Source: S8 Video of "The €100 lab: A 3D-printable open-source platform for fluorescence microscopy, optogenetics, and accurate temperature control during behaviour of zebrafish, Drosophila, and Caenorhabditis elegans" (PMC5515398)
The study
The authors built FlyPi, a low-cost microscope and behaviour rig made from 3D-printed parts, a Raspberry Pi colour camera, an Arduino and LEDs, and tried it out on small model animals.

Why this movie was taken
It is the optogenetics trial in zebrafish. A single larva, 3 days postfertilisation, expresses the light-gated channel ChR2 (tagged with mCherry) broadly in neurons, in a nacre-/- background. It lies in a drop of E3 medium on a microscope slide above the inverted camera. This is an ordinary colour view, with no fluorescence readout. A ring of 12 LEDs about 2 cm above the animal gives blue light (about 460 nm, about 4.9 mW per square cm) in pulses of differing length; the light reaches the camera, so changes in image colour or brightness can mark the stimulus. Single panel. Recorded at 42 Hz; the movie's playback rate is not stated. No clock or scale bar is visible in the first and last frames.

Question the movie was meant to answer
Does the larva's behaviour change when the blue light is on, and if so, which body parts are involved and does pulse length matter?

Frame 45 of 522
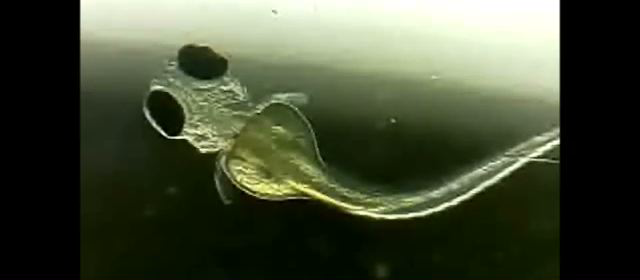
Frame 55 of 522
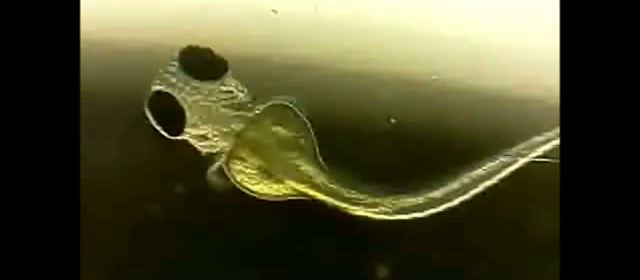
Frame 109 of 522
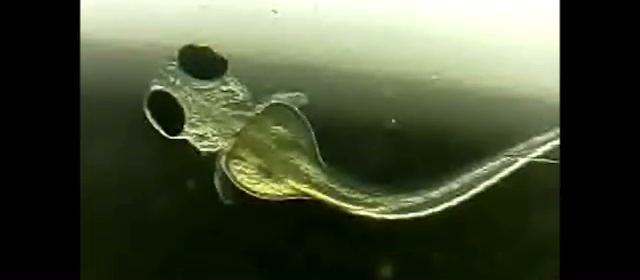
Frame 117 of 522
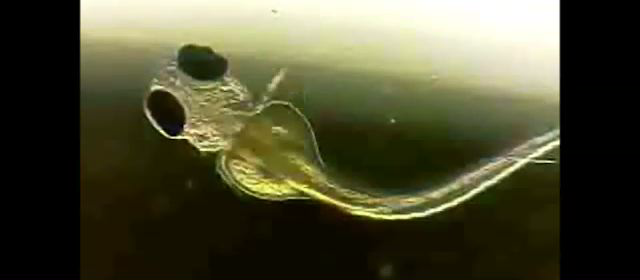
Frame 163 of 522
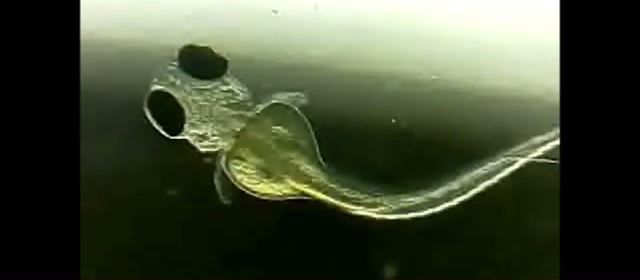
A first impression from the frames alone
Suspended particle appears to step tailward with each fin-only bout and to stay put between bouts. Seen, by eye on the contact sheets: a blurred particle below the trunk is displaced a little toward the tail after the first, second and fourth pulses and clearly more after the sixth, the longest fin-only bout. It is nearly still in the rests, across the failed third and fifth pulses and during the long silent part of the seventh, while a sharp speck above the trunk does not move. Smaller specks near the head also change position between bouts. Inference: the alternating fins pump net flow along the body without trunk movement, and the displacement scales with bout length. This is an independent readout of bout output and fits the proposed water-stirring role of fin bouts. The steps are small and need measuring.

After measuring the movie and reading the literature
Fin-only bouts push specks tailward in steps
In one young zebrafish, specks in the water jumped toward the tail in all four bouts of light-triggered fin beating before it swam, and stayed put in all three lit periods when the fins were still.

Whether fins cause this flow cannot be tested by intervention here: no fin-immobilised animal was filmed, the tail tip is out of view, and this is one larva. What can be tested is when the water moves.

Debris floats around a nearly stationary zebrafish larva while blue light triggers fin beating. I tracked the blurred particle below the trunk in every frame. It stepped tailward in 4 of 4 fin-only bouts, by 4.9, 3.3, 3.2 and 10.9 pixels, and in 0 of 3 lit periods when the fins were still: 0.6, 0.1 and -0.3 pixels. Steps measured inside rests never exceeded 0.9 pixels, and red, green and mean intensity agree. Speed is about 0.4 pixels per frame when the fins beat, lamp on or off, and about zero otherwise, including 104 lit frames. Light, heat and drift are therefore excluded. The observation is confirmed.

The other free specks agree, giving 5 of 5 moving tailward, on both sides of the body, while none of 5 stuck specks shifts progressively. Specks ahead of the fin advance 11 to 26 pixels per bout toward its base. One behind it is thrown about 43 pixels outward and tailward in bout 6. In the last pulse, the far particle starts moving while the fins beat, just before the trunk swims. Together these make fin strokes the likely driver, but this is inference.

Several measurements limit the first reader's account. The head shifts about one pixel in bouts and the rear trunk bends about two in bout 6, the bout with the largest step. A four-pixel slow bend without fin beats moved the particle hardly at all, so bending is at most a helper. Displacement ranks with bout duration, but over four bouts only and not proportionally: bout 6 gives twice the transport per frame. Specks also do not simply halt. The far particle rebounds 1.2 to 2.4 pixels after three of four bouts, above the 0.05 to 0.53 seen after failed pulses; after bout 1 the rebound is within artefact. Near-fin specks go back about 5 to 8 pixels after bouts 2 and 4. Its cause is untested.

The source paper plots fin brightness for four pulses; I found no mention of water movement in the passages, Fig 5 or S1 Fig. The physics is known: a review describes dye and modelling work in which larval fins draw in water and fold it along the body. What is left as new is a light-evoked, stepwise version with a partial rebound in one animal. A respiratory purpose is not tested. Bead tracing at full frame rate in several larvae, with fins immobilised as control, would settle cause, scaling and rebound.

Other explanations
1. LED heating, convection or light-driven motility (<2%): 104 lit, fin-silent frames give -0.04 px/frame; dark fin-active frames move as fast as lit ones.
2. Drift, codec, or colour and exposure change (<2% for steps): stuck specks stay; red, green and mean intensity agree. For: colour switching gives transient shifts of about 1 px, so the small bout-1 rebound may be this.
3. Steady drift or evaporation (<2%): rest steps never exceed 0.9 px and have mixed sign.
4. Body or unseen tail-tip recoil moves the water: main cause about 12%, contributor likely, especially in bout 6. For: head shift of about 1 px, trunk bend of about 2 px. Against: bending without fins moved nothing; paths bend around the fin.
5. Reversible sloshing only (<3%): a net step remains in 4 of 4 bouts. For: a partial rebound is real in 3 of 4 bouts for the far particle and for near-fin specks.

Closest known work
Nearest: PMC4097112 (Hale 2014 review, opened in passages): dye visualisation and fluid models (Green et al. 2011, 2013, not opened) show larval zebrafish fins pull distant fluid toward the trunk, move near-body fluid away and fold it along the body. Same: draw-in and transport along the body by fins. Left as new: ChR2-evoked fin-only bouts at 3 dpf in one larva, read out by stray debris as discrete steps with a partial rebound.
PMC3281131 (opened in passages): cites the same finding that slow-swim fin movements draw water across the larva; no such tracer steps in the passages read.
PMC5691796 (title and opening only, not opened): particle velocimetry of zebrafish swimming in a current; different behaviour.

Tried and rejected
Rejected: LED-driven motion, camera drift, steady drift, colour artefact as source of the steps. Withdrawn after re-check: a clear rebound after bout 1 of the far particle; and a mislabel, since the speck tracked in bout 4 from (171,192) in a check is N2, not N1. Not possible: stroke counting and stroke-phase analysis (the paper describes 4x temporal down-sampling, so the beat may be aliased); absolute speed (down-sampling implies about 10.5 Hz, the Fig 5D bar about 15 Hz); removal of fins; tail-tip motion. The rebound measure uses a peak value and is biased upward; failed pulses set its floor. N1's identity through bout 2 and past the fin in bout 4 is inferred. Far-particle tracking ends near frame 460.

